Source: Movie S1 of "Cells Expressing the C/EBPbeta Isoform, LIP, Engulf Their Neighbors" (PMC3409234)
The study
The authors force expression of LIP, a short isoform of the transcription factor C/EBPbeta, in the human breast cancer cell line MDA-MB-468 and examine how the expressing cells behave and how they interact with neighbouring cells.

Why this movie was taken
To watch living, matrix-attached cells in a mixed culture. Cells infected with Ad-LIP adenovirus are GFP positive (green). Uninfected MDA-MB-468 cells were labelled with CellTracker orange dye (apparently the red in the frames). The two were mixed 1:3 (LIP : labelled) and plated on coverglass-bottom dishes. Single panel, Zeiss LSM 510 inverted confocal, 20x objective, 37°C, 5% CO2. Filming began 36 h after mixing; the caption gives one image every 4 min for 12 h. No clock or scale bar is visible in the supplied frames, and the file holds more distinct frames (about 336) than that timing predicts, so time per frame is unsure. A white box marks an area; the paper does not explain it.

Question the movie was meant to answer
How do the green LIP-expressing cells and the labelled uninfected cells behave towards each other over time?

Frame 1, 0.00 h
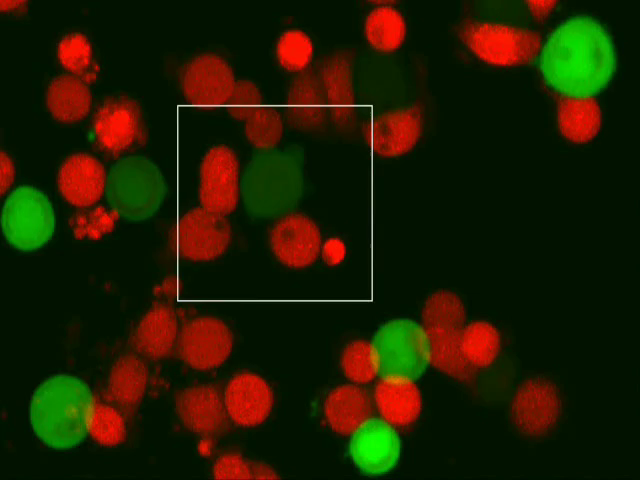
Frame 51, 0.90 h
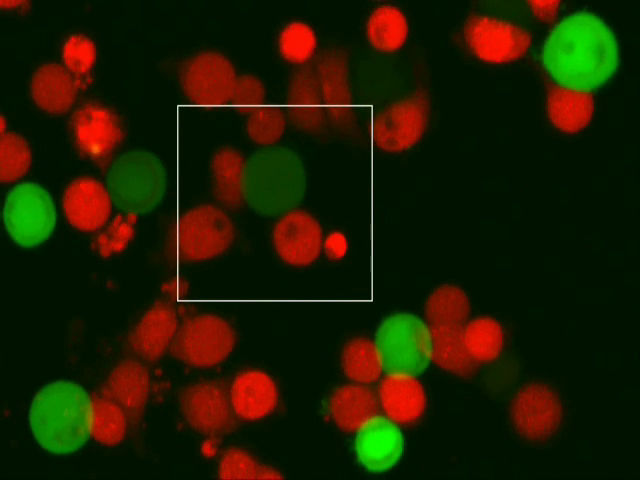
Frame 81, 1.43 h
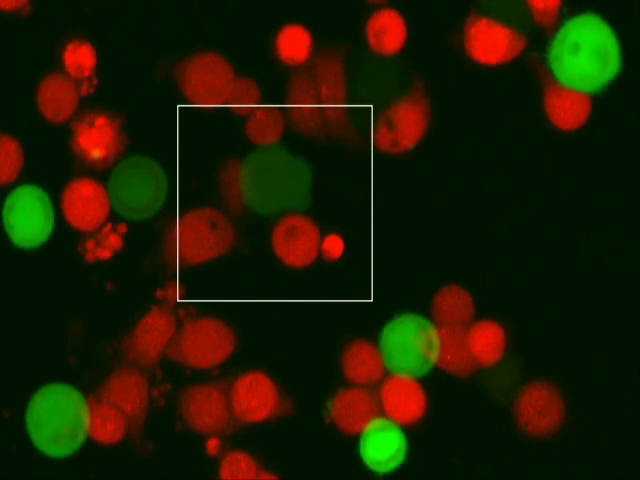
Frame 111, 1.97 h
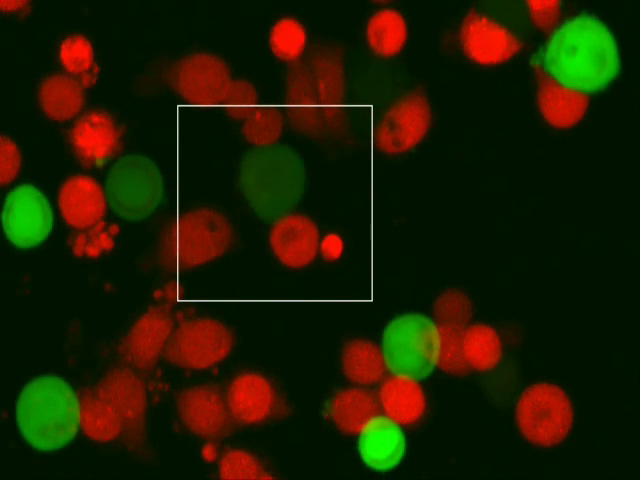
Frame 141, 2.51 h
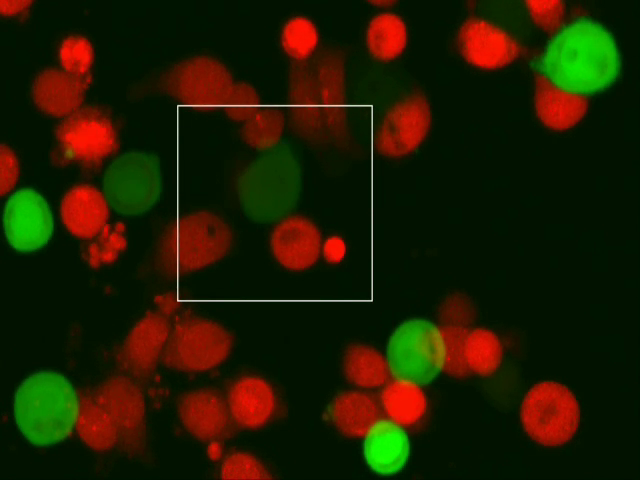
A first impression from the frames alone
The bead-bearing cell keeps its blebs on the pole away from the LIP cell while its smooth pole overlaps it, like an attempted entotic invasion. Seen: early on the beads lie below the labelled cell and reach toward the LIP cell. From about 3.4 h they fringe the far margin, and from about 5 h the cell is tapered, with its smooth end on the LIP cell and its beads at the distal end. It travels from the LIP cell's flank to its underside by about 8 h, overlaps it most at 9.6-9.7 h, then backs out by 9.94 h. Known: in entosis the cell going in drives the process, with actomyosin concentrated in its cortex away from the cell-cell junction. Inference: the uninfected cell may be pushing into the LIP cell and failing, so the LIP cell need not be the active partner. GFP is not thinned over the overlap, so stacking or rolling of a dying cell remains at least as likely.

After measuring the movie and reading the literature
Apparent bleb tail does not track cell contact
In one cell pair, a labelled cell slides partly over or under a LIP-expressing cell and partly back, but the clump of beads beside it does not follow the contact as a rear end should, and may be separate debris, so the movie does not show that the cell was pushing its way in.

This concerns one pair of cells. No z-stack, death marker, actin or myosin reporter exists for it, so the cause cannot be tested here.

A dye-labelled, uninfected cell meets a round LIP-expressing cell, with what looks like a tail of beads. The first reader suggested a failed entotic invasion, smooth end forward and blebs behind.

The encounter is real. Across 45 distinct images overlap rises from nothing to 27% of the LIP cell's area at 9.35-9.64 h, falls to 11%, and returns to 19%. "Backs out" is half true.

The polarity holds only loosely. Beads lie in the half away from the LIP cell in 21 of 24 marked images, but near opposite (at least 150 deg) in just 6 of 24; one of these is near deepest overlap, which favours the first reader. If the beads were a rear kept away from the contact, their direction should turn as the LIP cell's direction turns. It does not: r = -0.04 over 24 images, against 0.52-0.83 in a simulation of locked beads. The beads stay roughly below the cell while it slides round its partner.

The beads may not belong to the cell. A dark valley separates them in 6 of 24 images, all early; they later cross the face of the body, and the body fades about fourfold and partly recovers while they stay bright. Against this, 18 of 24 images show no valley, and the two move together (r = 0.66 and 0.69). I favour two loosely attached objects at about 68%; a single blebbing cell stays at about 24%. That the clump is dead-cell debris is a guess.

No entry was seen. The LIP cell stays round and its GFP is not displaced under the red, whereas a cell inside a LIP cell in Movie S3 halves it. This is weak: S3 came from another microscope, the same test failed on S4, and Fig. 7 and Movie S6 show that a single plane can miss an internal cell.

The paper does not describe this pair in the passages read. It argues for engulfment over invasion and shows apoptotic targets are taken up less. Rear blebbing by entotic invaders is already published, and entosis in attached cells too, so even the favourable reading adds little.

Verdict: a real overlap between two cells, with an apparent bleb pole that is probably made by superposition and by one cell sliding round another. Failed entosis is not excluded, at about 4%.

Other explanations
1. One dying or blebbing cell that rolls and stacks against the LIP cell: about 24%. For: no valley in 18 of 24 images, correlated steps, unbroken outline mid-movie. Against: early gap, beads crossing the body face, different brightness behaviour.
2. Attempted entotic invasion with rear blebs: about 4%. For: beads on the far half in 21 of 24 images; 155 deg near deepest overlap; in-and-out overlap. Against: bearings not locked, no in-plane dent or GFP void (weak). Published entotic blebs cycle in about 2 min, too fast for this sampling to test.
3. LIP cell actively wrapping this labelled cell: about 3%. Against: it stays round with no cup, while its area falls about 15-18% and GFP rises about 20%; a cup out of plane is untested.
4. Purely technical fault: about 1%; held frames explain only the stepwise motion.

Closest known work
Nearest: PMC4091095 (opened passages). In entosis of non-adherent MCF10A cells the invading cell blebs extensively, then forms an actin-rich rear; blebs cycle in about 2 min. Same: irregular end away from the partner, loosely. Differs: here attached culture, beads in every sampled image, bearing not locked, no internalisation. Nothing is left as new once the pole claim is dropped.
PMC5505699 (opened passages): entosis in adherent epithelial cells driven by mitosis, with complete cell-in-cell formation; so attachment alone would not be new.
PMC3409234 (source, opened): LIP cells engulf and release neighbours.
PMC4490561 (opened passages): apoptotic fragmentation; beaded strings in monocytes, not found in the epithelial types tested. General idea only.

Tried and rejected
Automatic bead tracking drifted onto the box line and a neighbour; replaced by hand-marked seeds, not repeated by a second observer. Intensity-control coordinates missed several cells; mean field red used instead. S4 arm of the void test failed. Step-to-step change in bead versus LIP bearing was inconclusive (r = 0.28, p = 0.19). An earlier two-object probability of about 80% was lowered because 18 of 24 images show no valley.

